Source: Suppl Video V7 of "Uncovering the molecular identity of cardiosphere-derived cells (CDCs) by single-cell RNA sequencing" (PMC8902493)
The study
The authors characterise human cells grown from heart biopsies via cardiospheres (CDCs), compare them with cardiac fibroblasts and other non-myocyte cells, and test extracellular vesicles from CDCs and fibroblasts on several cardiac cell types in culture.

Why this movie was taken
It belongs to the quality control of neonatal rat cardiomyocytes (NRCMs), isolated from 0–1 day old Sprague Dawley rats, which were later used in apoptosis assays (cobalt chloride, then growth medium, serum-free medium or vesicles). The movie appears to show the culture before such treatment, but this is not stated. Single panel, transmitted light (phase-contrast appearance), no fluorescent marker or label. The preparation may contain other cell types, which are not marked. Frame interval, total duration and scale are not given; there is no printed clock or scale bar.

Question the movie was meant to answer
Do the cultured cells show spontaneous activity, and if so, which cells, where in the field, and with what timing?

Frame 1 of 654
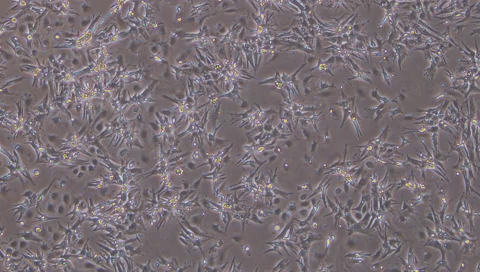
Newborn rat heart cells have settled here into a sparse, branching network rather than a sealed sheet. Spindle-shaped and spiky cells gather in star-like clusters, and many touch their neighbours through tapering processes. These thick, high-contrast cells are probably the cardiomyocytes. The flatter, rounder cells with visible nuclei, lying in the gaps and in small patches, could be fibroblasts, endothelial cells or other non-myocytes, but nothing labels them and shape alone cannot settle it. The bright round bodies on the clusters are probably dead or poorly attached cells left from isolation, although some could be living rounded cells.

Neonatal cardiomyocytes in other cultures often beat without a pacemaker: the membrane depolarises spontaneously, calcium enters through L-type channels and releases more from the sarcoplasmic reticulum, and the myofibrils shorten until calcium is pumped away. Gap junctions, mainly connexin 43, pass the depolarisation on, so contact can bring separate clusters into one rhythm, while cell-free gaps can delay or block it.

The recording tests whether these cells beat, and whether clusters do so together or independently. A single frame shows attached, spread cells with apparent routes for coupling, but it cannot show contraction, its phase, or whether the contacts conduct.

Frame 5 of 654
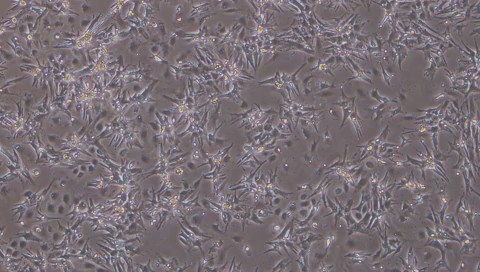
One small group of heart cells seems to be finishing a contraction as the recording opens, while the rest of the culture is already relaxed. The linked star-like clusters in the middle of the field, bordered by cell-poor gaps, are slightly drawn in at frame 1, with the round bodies on them displaced, and are back at longer length by frame 3. The large surrounding network and the flat cells in the gaps keep their positions through frame 5.

A quick, reversible release of this kind fits relaxation at the end of a beat: calcium is pumped back, the myofibrils let go, and the stretched matrix attachments restore length. One shortened frame at the very start cannot prove a rhythm, and the movement is tiny.

If it is a beat, the middle group was active while its neighbours were already relaxed, so its timing differs from theirs, either because it fires later or because it relaxes later. The still frames that follow provide a resting shape against which the next shortening can be judged.

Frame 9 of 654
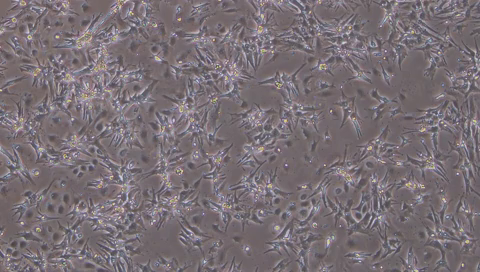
The heart cells stay at rest through this interval. The star-like clusters keep their spread, the long processes between them neither shorten nor tug on their neighbours, and the round bodies on top are not displaced. The middle group that relaxed after frame 1 stays relaxed too.

The main network's resting stretch now spans frames 1–9, still a very short part of the recording and of unknown real duration. It argues against beating faster than once in about nine frames, but slower beating remains possible. If these cells pace themselves, they are probably in diastole, with cytosolic calcium low, myofibrils at resting length and the membrane drifting slowly towards threshold.

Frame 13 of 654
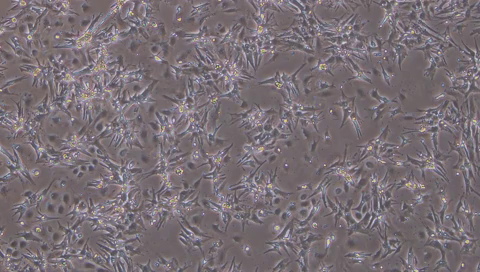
The heart cells remain at resting length, with no contraction in either the surrounding network or the middle group. Around the central cell-poor gap the star-like clusters keep their arms extended, and the spindle cells bordering it neither shorten nor pull on the flat, round-nucleated cells beside them.

The surrounding network has now been still for thirteen frames, and the middle group since frame 3. This fits cardiomyocytes in diastole, but cells that are not firing would look the same. With no frame interval, the pause cannot be turned into a beating rate. Simultaneous stillness is not evidence of electrical coupling either, since unconnected cells also look alike between beats; the apparent release of only the middle group at the start is the one hint so far that the culture may not act as a single unit.

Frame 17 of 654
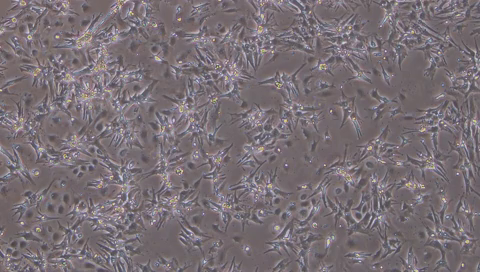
The heart cells remain at resting length from frame 13 to 17. Beside the central gap, the elongated cells keep their free tips in place, the curved cluster with round bodies on it does not shorten, and the flat, round-nucleated cells next to it are not dragged. The surrounding network has now been relaxed since the recording began, and the middle group since frame 3.

The flat cells provide a useful passive comparison: if they are non-myocytes, as their shape only suggests, any quick movement they make should come from a contracting neighbour pulling on them. Their stillness gives no sign of such a pull. This extends the resting baseline without separating a long diastolic pause from electrical silence, which transmitted light cannot do while nothing shortens.

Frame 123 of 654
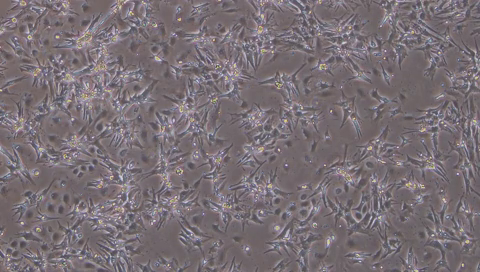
The heart cells are beating spontaneously. After the quiet opening, the star-like clusters across most of the field twitch together near frames 21, 40, 52, 71, 89, 101 and 115, drawing in slightly, carrying their round bodies along, and springing back each time. The excursions are tiny, at most about a thousandth of the field's width, so resting shape and architecture look unchanged. The last contraction, near frame 115, has relaxed again by frame 123.

Clusters far apart shorten within about four frames of each other, the limit of the timing here. In other cultures such synchrony comes from gap junctions passing one pacemaker's depolarisation through the network, and that is probably so here; where a beat starts cannot be resolved. Spacings of 12–19 frames would mean roughly 1.3–2.5 beats per second at ordinary video speed, which is a guess. Another neonatal rat culture beat at about 129 per minute [PMC3440323].

The middle group behaves differently. It contracts only twice, near frames 24 and 94, each time a few frames after the surrounding network, and skips the other beats. That is probably partial conduction block into a poorly connected patch; a slow local pacemaker timed by its neighbours is less likely.

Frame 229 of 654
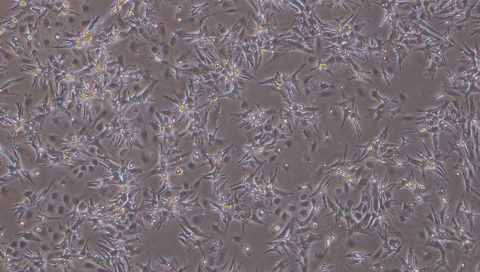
The main network keeps a fairly regular beat, contracting seven more times, near frames 130, 142, 159, 174, 187, 203 and 215, at spacings of 12–17 frames. At each one the clusters draw in and drag their round bodies slightly, from one side of the field to the other, and relax before the next. By frame 229 they are relaxed again.

The middle group contracts three times, near frames 137, 163 and 221, always 4–7 frames after a network beat, and rests through the others. A delay followed by dropped beats is how a weak junction behaves in other cardiac tissue: the few bridging cells deliver too little current to excite the cells beyond, so the impulse arrives late or fails. Coupled non-myocytes, which slow conduction in other neonatal rat cultures by loading the myocytes electrically [PMC7113375], could contribute, but cell identity and coupling are not shown here.

The cells return to nearly the same resting shape after every twitch, with their contacts intact. That argues against sustained hypercontracture, in which calcium overload would hold them short.

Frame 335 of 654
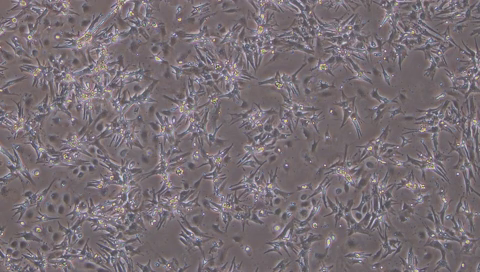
The main network beats three more times, near frames 232, 249 and 266, and then stops. The middle group follows the last of these, contracting near frame 272, and has relaxed by about frame 285. From there to frame 335 no cluster twitches, including the small star-like cluster at the edge of the central gap and the bridging cell below the dense cluster.

The whole field falls silent together, so the pacemaker driving the network has probably paused, rather than each cluster losing the ability to shorten. That neither domain continues alone also suggests that the middle group has no brisk rhythm of its own. The silence already lasts several times the earlier 12–19 frame cycle. Neonatal rat monolayers elsewhere also show occasional pauses between bursts [PMC4452796]; changes in pacemaker currents or calcium release could cause one, but nothing here reports them.

The clusters keep creeping slightly towards a longer resting shape after the last twitch, which may be residual tension being released, though slow drift of the image could add to it.

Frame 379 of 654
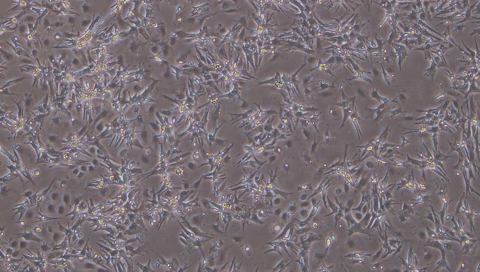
The heart cells are still in the pause. From frame 335 to 379 neither the main network nor the middle group twitches: the cell with two long parallel arms keeps its length, the curved cluster carrying round bodies does not tighten, and the flat, round-nucleated cell beside it is not dragged.

Silence has now lasted roughly 100 frames since the last contraction relaxed, against a cycle of 12–19 frames before it. Weak contraction is an unlikely explanation, because the same cells twitched visibly earlier. The network has probably not been firing, with the membrane failing to reach threshold and cytosolic calcium low. In another study, contraction-free intervals longer than 3 seconds occurred in about 5% of neonatal rat cultures on glass and more often on some silicone substrates [PMC4452796]; whether this pause is that long is unknown without the frame interval. Cooling outside the incubator could slow the pacemaker, but the stage temperature is not given. Spread arms and intact contacts show that the cells have not detached or gone into contracture.

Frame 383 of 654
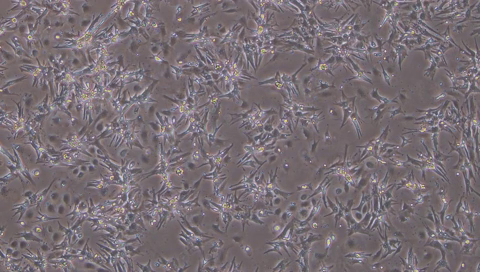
The pause ends: the heart cells contract again between frames 381 and 383. Clusters all over the main network draw in together within these two frames, carrying their round bodies with them, and this twitch is among the strongest in the recording so far. The middle group also begins to shorten at frame 383, almost in step with the rest.

A pacemaker somewhere has reached threshold again after a gap of about 116 frames between beats, and the impulse has crossed the network faster than the frames can order, so its origin cannot be named. The strength of this first beat would fit post-rest potentiation, in which a long diastole lets the sarcoplasmic reticulum refill and the release channels recover, but calcium is not reported here. The middle group's short delay fits the block suggested earlier: after a long rest its cells, and those bridging to it, would be fully recovered and easiest to excite.

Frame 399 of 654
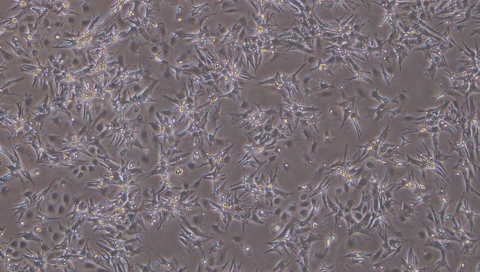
The heart cells hold this contraction for a few frames and then relax. The crowded network left of centre stays short through frame 389 and releases by frame 391, its spiky cells and round bodies springing back. The broad flat cell they partly surround moves far less than they do, as expected if it is pulled passively. The middle group holds on slightly longer, until about frame 393, and releases by 395, in line with its later start.

The contracted phase therefore lasts about 8 frames, followed by a slow tail of relaxation to frame 399 as calcium is cleared and the matrix attachments recoil. At ordinary video speed, a guess, that is about a quarter to a third of a second, plausible for a neonatal cardiomyocyte twitch. No second beat follows, although this interval is as long as one earlier cycle, so the pacemaker has not yet regained its former pace.

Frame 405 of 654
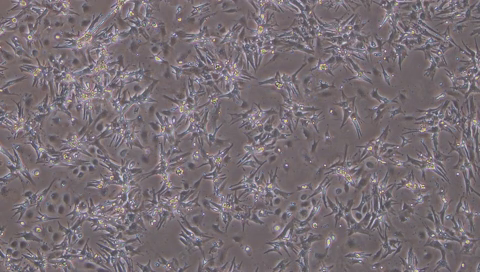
The heart cells are in diastole between beats. In the dense network left of centre, the elongated cell with a toothed edge keeps its length and the spacing of its spikes from frame 399 to 405, the bundle of parallel processes below it does not draw together, and the broad flat cell they partly surround is not pulled. The middle group is relaxed too.

Only a faint tail of relaxation from the single beat at frame 383 remains. More than a full former cycle has now passed without another beat, so the restart is slow rather than an immediate return to the old rhythm. Slow diastolic depolarisation would give this picture, but no voltage signal is available to show it.

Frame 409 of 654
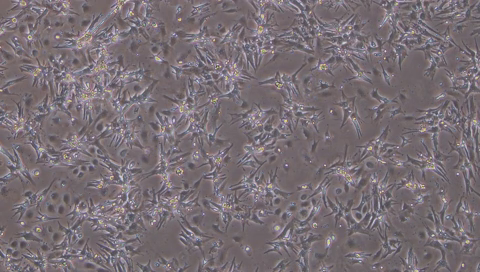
The heart cells stay in diastole over these four frames. The chain of spiky cells running from one star-like cluster to the next keeps its length and the angles of its side arms, the clusters on either side do not draw closer, and the round body between them stays put.

That chain is a possible conduction path, since the clusters it joins contracted together at frame 383. With no beat in this interval, nothing more can be said about conduction along it. The network is simply resting, about 26 frames after its last contraction began, with its spread arms and contacts ready to transmit the next one.

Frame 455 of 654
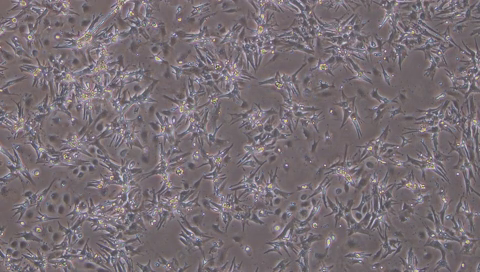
The heart cells produce a second beat after the pause, near frame 442. Clusters of the main network show a slight first movement at about frame 439, draw in fully by 443, and relax by 451, in the dense network on the left as well as across the rest of the field. The middle group shortens at 443 too and releases at about 455, so it again follows almost at once.

The interval since the previous beat is about 60 frames, half the preceding gap but still several times the earlier cycle, so the pacemaker is recovering in steps. The small movement before the full twitch may mean that part of the network fired or moved first, but the timing is too coarse to locate a starting point. Near-immediate conduction into the middle group at this slow pace supports the idea that rest restores excitability at its weak junction. Full relaxation after the twitch shows that no tension accumulates between these widely spaced beats.

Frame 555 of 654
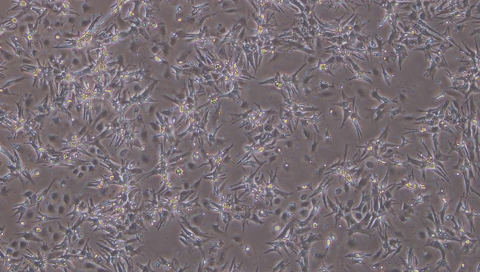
The heart cells regain their rhythm. The main network contracts near frames 478, 491, 513, 528 and 544, so the beats now follow at about 36, 13, 22, 15 and 16 frames, close to the original cycle. The cells around the curved arm between the two dense clusters take part, twitching and recoiling with the rest.

The middle group now follows every beat, at about frames 479, 499, 517, 531 and 545. Its delay is longest, about 8 frames, for the beat that comes only 13 frames after the one before, and shorter for the others. An early beat that crosses late is what a weak junction does when the tissue beyond it has not fully recovered, although the measured timing is good to only about four frames. Passing every beat is new: before the pause, most beats at similar spacing failed to cross.

A gradual return to speed is seen in other pacemaking tissue after a pause. The network's adhesion holds, with no visible rounding, blebbing or detachment, though early apoptosis would not show in transmitted light.

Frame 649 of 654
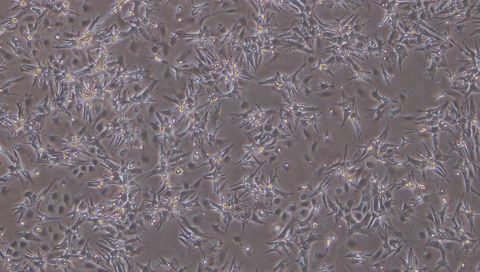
The heart cells end the recording beating fast. The main network contracts near frames 557, 570, 583, 595, 608, 620, 632 and 641, about every 12–13 frames and slightly sooner for the last, as quick as its fastest pace before the pause. The star-like clusters around the curved arm join in, and the last contraction is released at about frame 649. Between these close beats the clusters do not return as fully to their rested length, probably because the next twitch begins before relaxation is complete.

The middle group stops following. It contracts near frames 561 and 604, a few frames after network beats, and ignores the rest. One-to-one following is therefore lost as the network speeds up, which supports a rate-dependent block at its border. An independent slow pacemaker is less likely, because each of its beats falls shortly after a network beat.

The movie therefore shows spontaneous, coordinated contraction, with one pause and one partly uncoupled patch. It does not reveal the pacemaker's position or the cause of the pause. Voltage or calcium imaging would show whether the impulse fails at the border or the patch fires without shortening.

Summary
These newborn rat heart cells form an attached, branching network of spiky clusters, probably rich in cardiomyocytes, with flatter, unidentified cells in the gaps. The network beats spontaneously. Its clusters draw in and spring back together, at most about a thousandth of the field's width, so the beats are easy to miss by eye. In other cultures pacemaking cells trigger such beats: depolarisation releases calcium, the myofibrils shorten, and gap junctions pass the signal on.

After a quiet opening, the main network beat about every 12–19 frames from frame 21 to about frame 266, 17 beats in all. It then fell silent for about 116 frames. It restarted at frame 383, beat again near 442 and 478, and accelerated to a beat every 12–13 frames by the end, giving 15 more beats. A small group of linked clusters in the middle of the field, bordered by cell-poor gaps, beat only 15 times after frame 20, each time shortly after a main-network beat. The network kept its arms, bridges and contacts throughout, with no sign of sustained hypercontracture or mass detachment.

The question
Yes, the cells show spontaneous activity. Clusters across most of the field contract in one rhythm, together within about four frames, which is the timing limit. The middle group is the exception: from frame 21 to 266 it answered 5 of 17 network beats (its last response, near frame 272, included), after the restart it followed nine consecutive beats up to frame 561, and then it answered only one of the last seven. Its delay was about 1–9 frames. Random timing within the network cycle would very rarely give this, so the group is probably driven by the network through a weak connection. A few flat cells are moved slightly in step, probably pulled by their neighbours.

The pacemaker's position and the direction of spread are not resolved. Real rates are unknown because the frame interval is missing; at ordinary video speed, a guess, the fast phases would be roughly 1.3–2.5 beats per second, near the 129 per minute of another neonatal rat culture [PMC3440323]. Contractile activity alone does not identify which cells are cardiomyocytes. The kymograph missed the beating because its line crosses mainly a cell-poor area.

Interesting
1. The middle group behaves like tissue beyond a partial conduction block: it follows promptly after long rests, with delay or dropped beats at faster rates. I am confident of the timing and moderately confident of the cause; rate is not the whole story, since beats at similar spacing failed before the pause and crossed just after it. Voltage mapping across its border, connexin 43 staining and pacing at several rates would test this.

2. The whole culture paused and then regained its rhythm stepwise. Both domains fell silent, so loss of the shared pacemaker is most likely; cooling, handling and spontaneous pacemaker variability are all possible. Pauses between bursts are known in other neonatal rat monolayers [PMC4452796]. Longer recordings at controlled temperature, with calcium imaging, would separate these, and would show how far the pause affects the use of beating as a quality check.

3. Several faint or bright bodies glide steadily across the field in the same direction from the first frame, while the cells stay anchored. The one in the kymograph enters its line at about frame 330 and comes into sharper focus as it travels about 4% of the field's width in the whole movie. They are probably floating or settling cells and debris carried by a slow flow; my confidence is fairly high. Bright bodies resting on clusters instead move with each beat. A focus series and a viability dye would show which are living cells and how far they could raise background in a death assay.

